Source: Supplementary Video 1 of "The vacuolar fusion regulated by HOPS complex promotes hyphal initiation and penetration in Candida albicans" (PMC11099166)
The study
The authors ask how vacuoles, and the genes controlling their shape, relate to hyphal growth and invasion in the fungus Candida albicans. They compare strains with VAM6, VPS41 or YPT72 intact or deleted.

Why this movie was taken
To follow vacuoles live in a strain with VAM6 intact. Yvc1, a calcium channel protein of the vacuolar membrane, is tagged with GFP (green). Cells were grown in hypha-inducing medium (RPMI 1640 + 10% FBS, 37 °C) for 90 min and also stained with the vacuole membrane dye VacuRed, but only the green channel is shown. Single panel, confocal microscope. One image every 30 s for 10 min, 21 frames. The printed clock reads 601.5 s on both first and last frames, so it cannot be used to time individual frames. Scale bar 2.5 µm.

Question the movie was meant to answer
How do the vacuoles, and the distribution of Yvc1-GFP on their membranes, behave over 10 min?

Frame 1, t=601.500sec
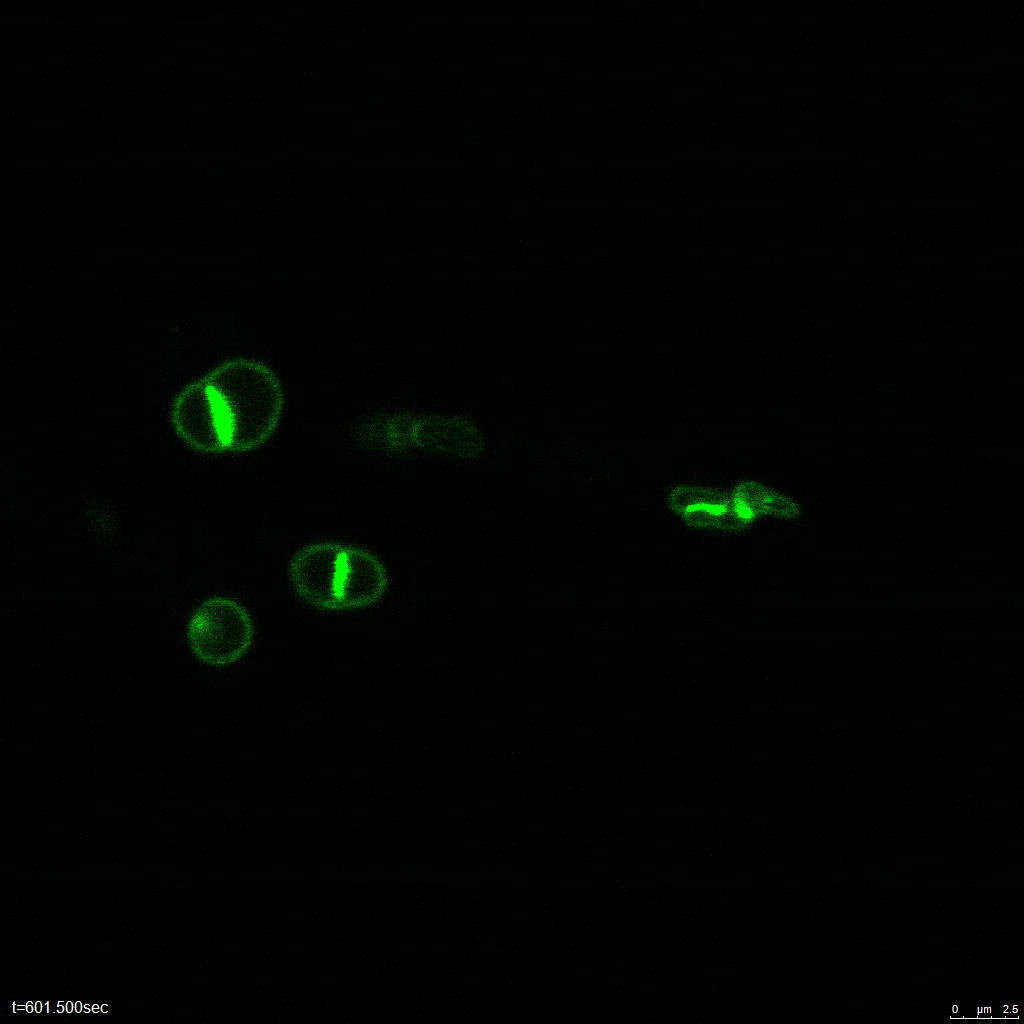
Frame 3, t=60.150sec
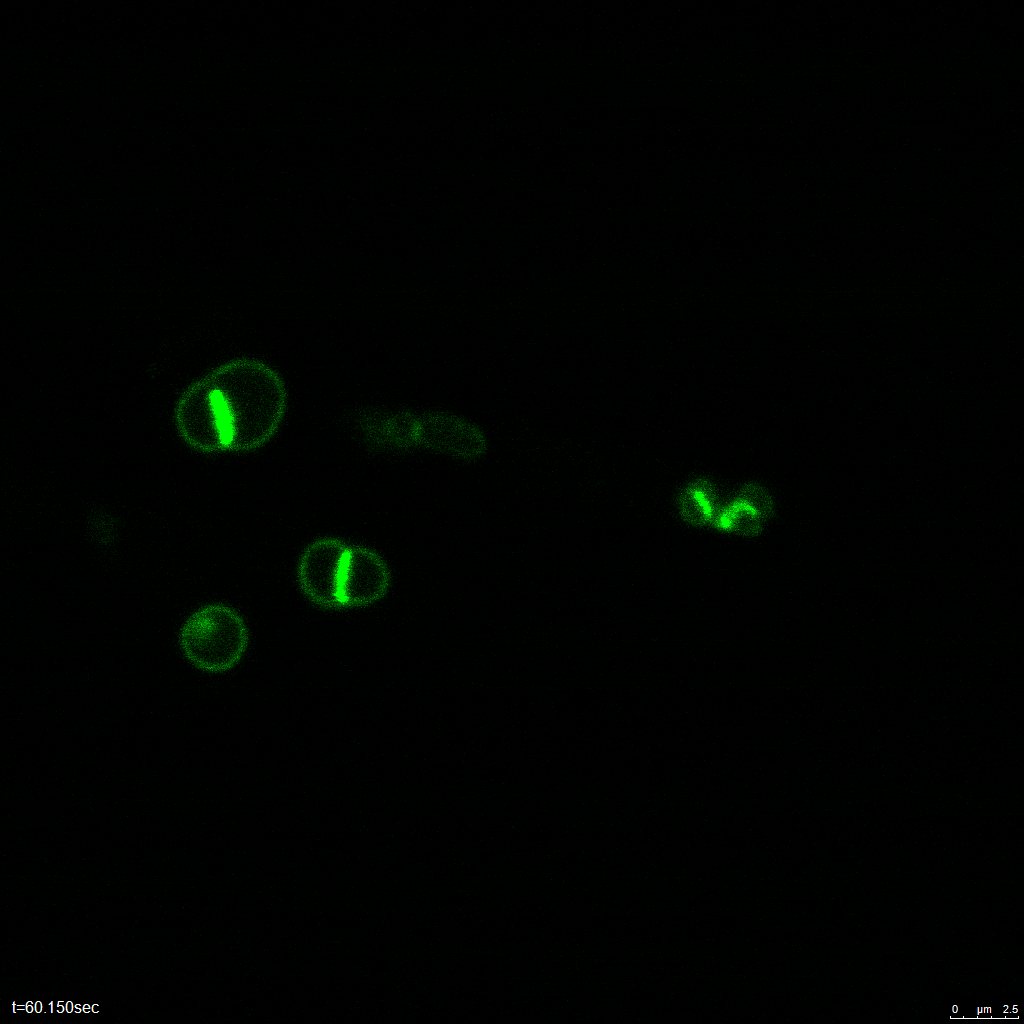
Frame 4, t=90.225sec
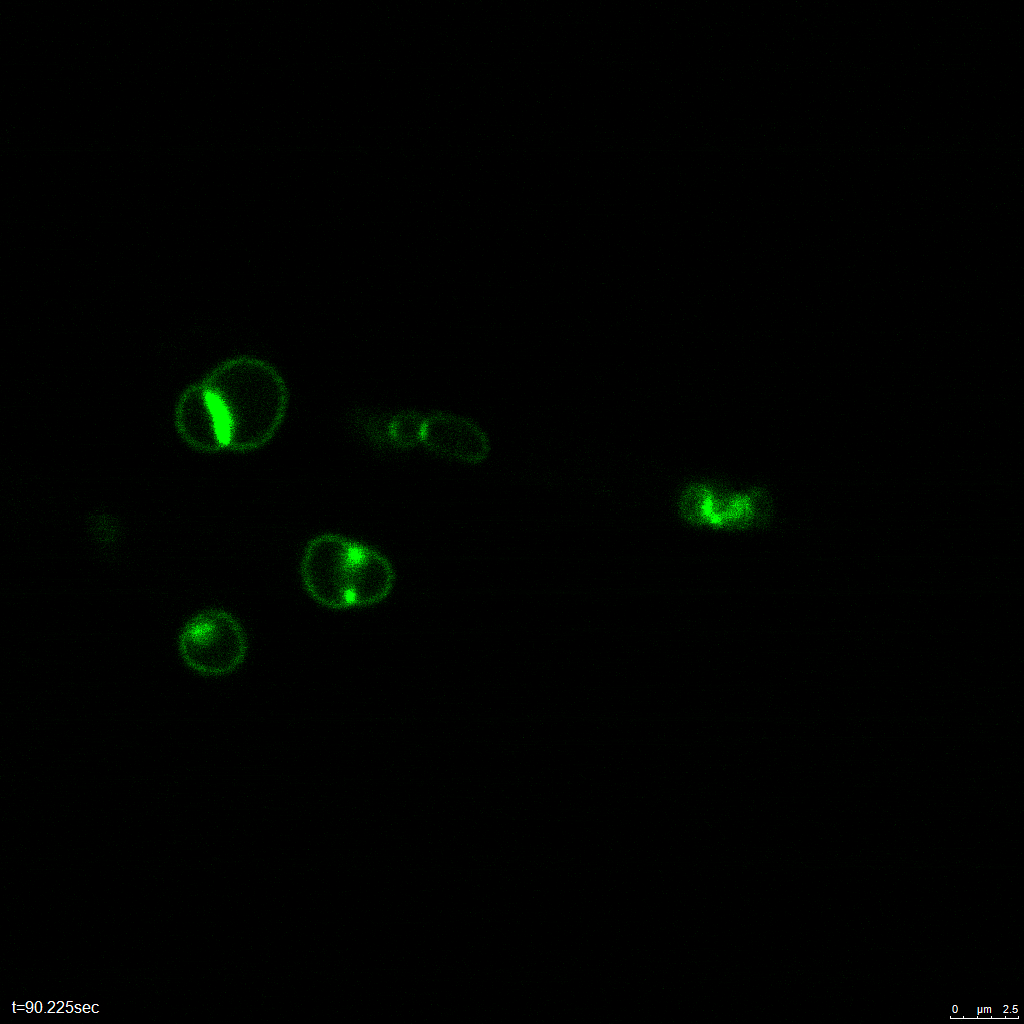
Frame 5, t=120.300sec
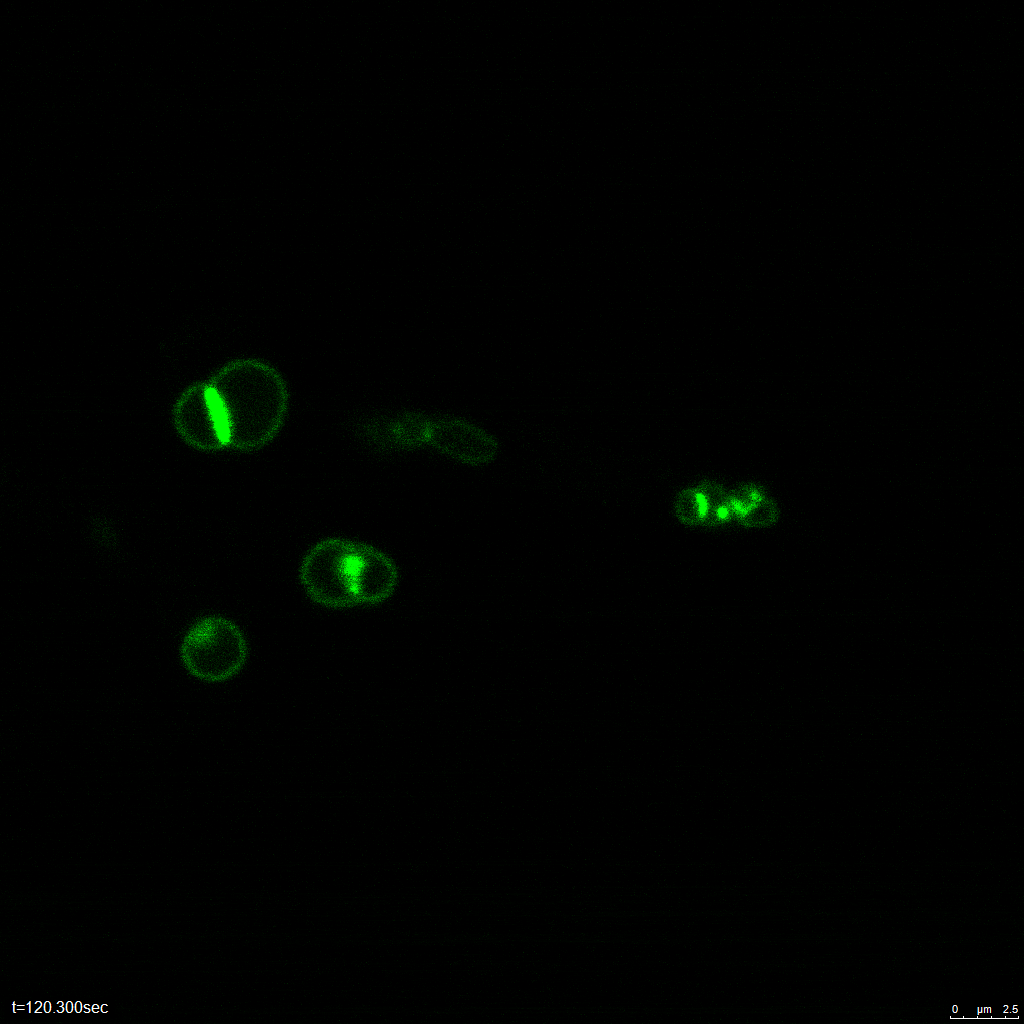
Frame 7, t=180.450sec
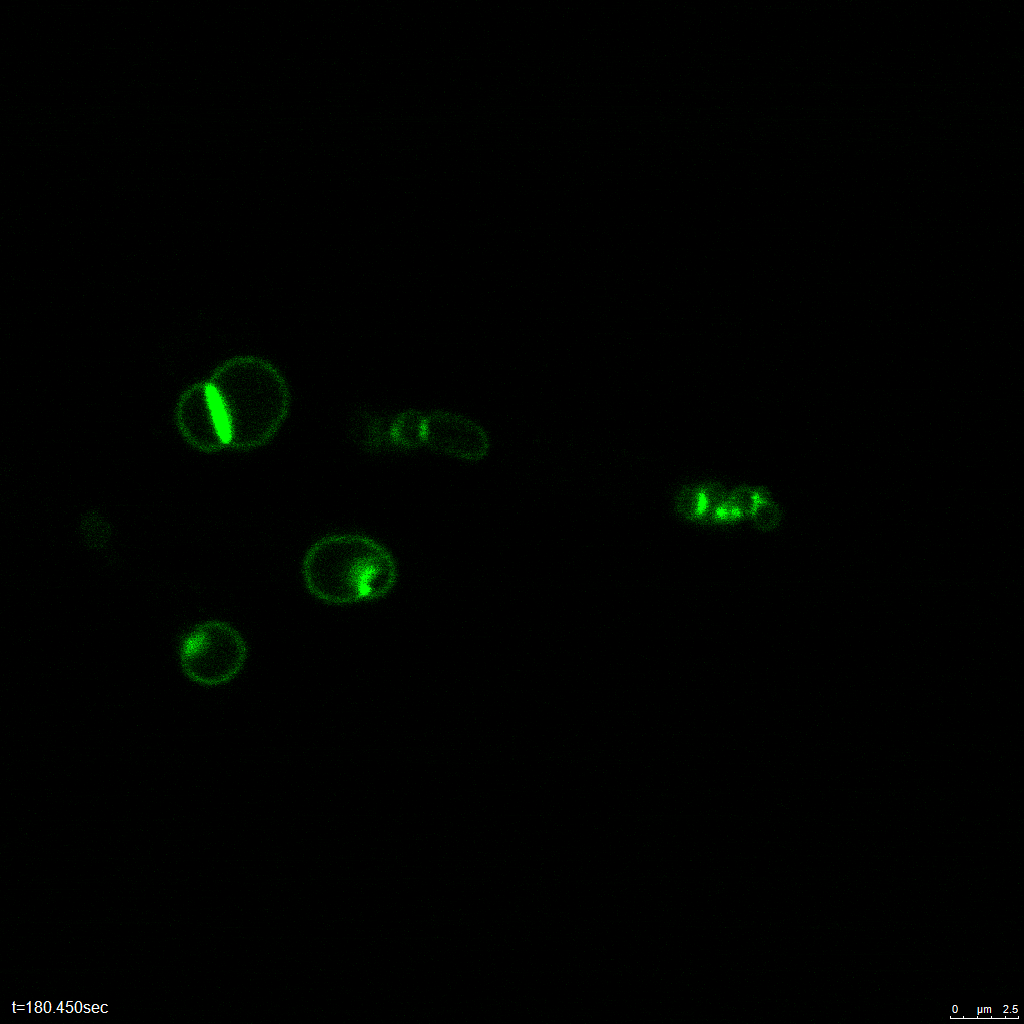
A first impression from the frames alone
Yvc1-GFP is concentrated at vacuole contacts well beyond what two stacked membranes would give. Seen: contact bars stay saturated while the free rims stay faint, in two separate large pairs and in the tip cluster, for as long as ten minutes. Established: two apposed membranes should give about twice the rim signal. Inference: Yvc1 is trapped or recruited at the contact, so a calcium channel would be focused where vacuoles touch. Stacked membrane, GFP pairing across the gap, or overexpression could produce the same picture. The background does not explain this enrichment.

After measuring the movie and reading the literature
Bright channel protein bars between touching vacuoles
In this one movie a fluorescently tagged calcium channel is several times brighter where fungal vacuoles touch than on the free membrane, usually more than two stacked membranes should give, but the source paper already reports the accumulation and the tag or forced expression may cause it.

The tests that would settle the cause cannot be run on the public files: the membrane dye VacuRed is clipped on most membrane in the companion movie, and there is no monomeric GFP, native promoter or second tagged membrane protein. What follows is about brightness, in one movie.

When two vacuoles press together, the contact holds two membranes, so an evenly spread protein should look about twice as bright there as on the free rim. GFP-tagged Yvc1 exceeds that in all usable frames at 4 of 5 sites, in 2 cells. In the mother cell the bar is at least 4-6 times brighter at its peak, and at least 9-13 times integrated, in 21 of 21 frames. A second pair gives at least 4.1-4.6 and 6.2-7.8 in 3 of 3 usable frames. The hyphal-tip patches reach at least fourfold. A faint contact in mid-hypha, almost unclipped, gives 2.3-5.6, median 4.2.

Some measurements go against the reading. The neighbouring mid-hypha contact falls below twofold in 6 of 21 frames, and a lone round vacuole with no labelled partner in view also has a patch 1.7-4.4 times its rim in 21 of 21 frames. Bright patches are therefore not proved to need a vacuole contact. VacuRed is also raised at the mid-hypha contact; in the one frame with little clipping, red is 1.5 times rim while green is 3.1. Folded membrane stays possible.

Two causes remain strongest. Budding yeast concentrates some membrane proteins in the boundary between docked vacuoles and excludes others (PMC6299085). Alternatively, GFP on facing membranes may pair: in plants, vacuolar structures of threefold brightness or more were linked to dimerising GFP, although this is disputed (PMC4411111). Actin-promoter expression, listed for the derivative strain, would favour pairing. A focused calcium source is untested.

The finding is not new. The authors write that Yvc1-GFP 'unexpectedly' accumulated at the fusion site as a bright region, mark it with arrows in Fig. 2g and use it as a fusion marker; the peer-review file repeats this in text and figure. I add lower-bound ratios and a qualification: the mother-cell bar lasts all 21 frames, and in the second pair a bright patch remains to the last frame, so the movie does not simply show the highlight vanishing. The vam6-deleted movies have no resolved docked pairs and cannot serve as a negative.

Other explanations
1. Two stacked membranes only, about 8%. For: left mid-hypha contact below 2 in 6 of 21 frames. Against: >=6-13 integrated in A and B.
2. Display offset or gamma as the main cause, about 8%. For: black level 0. Against: clipping acts the other way at A, B and the tip.
3. Folded or multilayered membrane, about 15%. For: red is also raised at the mid-hypha contact, 58 against 13 in frame 1 (88% clipped) and 42 against 28, i.e. 1.5, in frame 2 where only 16% of pixels clip and green is 3.1. The axial red profile is also peaked at the contact. The lone-vacuole patch fits a fold too. Against: frame 2 green exceeds red; the large pairs have no red bar standing out as the green does, though red is clipped (red integrated ratio 1.4-1.8 in A, about 1.0 in B); untagged vacuoles in Fig. 5d show no extreme bar by eye.
4. GFP pairing between facing membranes: strong. PMC4411111 describes Segami 2014, linking plant structures of threefold or more brightness to dimerising GFP and twofold ones to a non-dimerising GFP, and also disputes that this explains everything. The GFP variant here was not established.

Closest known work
Nearest: PMC11099166 (source, opened): same observation, strain and movie; no ratio. What is left as new is only the lower-bound ratios, the lone-vacuole patch and the persistence after pair B reorganises. PMC6299085 (opened): S. cerevisiae boundary membranes enrich Fth1-GFP and Hxt3-GFP against FM4-64, near 2 being the stacking baseline; same geometry, different species and protein; no Yvc1 in the passages returned. PMC4411111 (opened): plant vacuole bulbs and the GFP-pairing argument; different structure, same possible artefact. PMC4371836 (Segami 2014): not available, known only through PMC4411111. PMC3438137 (opened): search for dimerisation gave no match.

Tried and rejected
VacuRed from Video 2 as normaliser: red clips about 74-77 units above brightfield on most membrane, so no true ratio at large contacts; the one low-clip frame at the mid-hypha contact (frame 2: green 3.1, red 1.5) is a single frame and red is thresholded at its low end. vam6 movies as negative control: p99/median 4.5-5.0 against 6.2-8.5 in the main movie, but contacts cannot be drawn. Pair B after frame 3 is not used because the bar tilts. Rim dimming in A fits bleaching or focus, so the rising ratio is not read as recruitment.

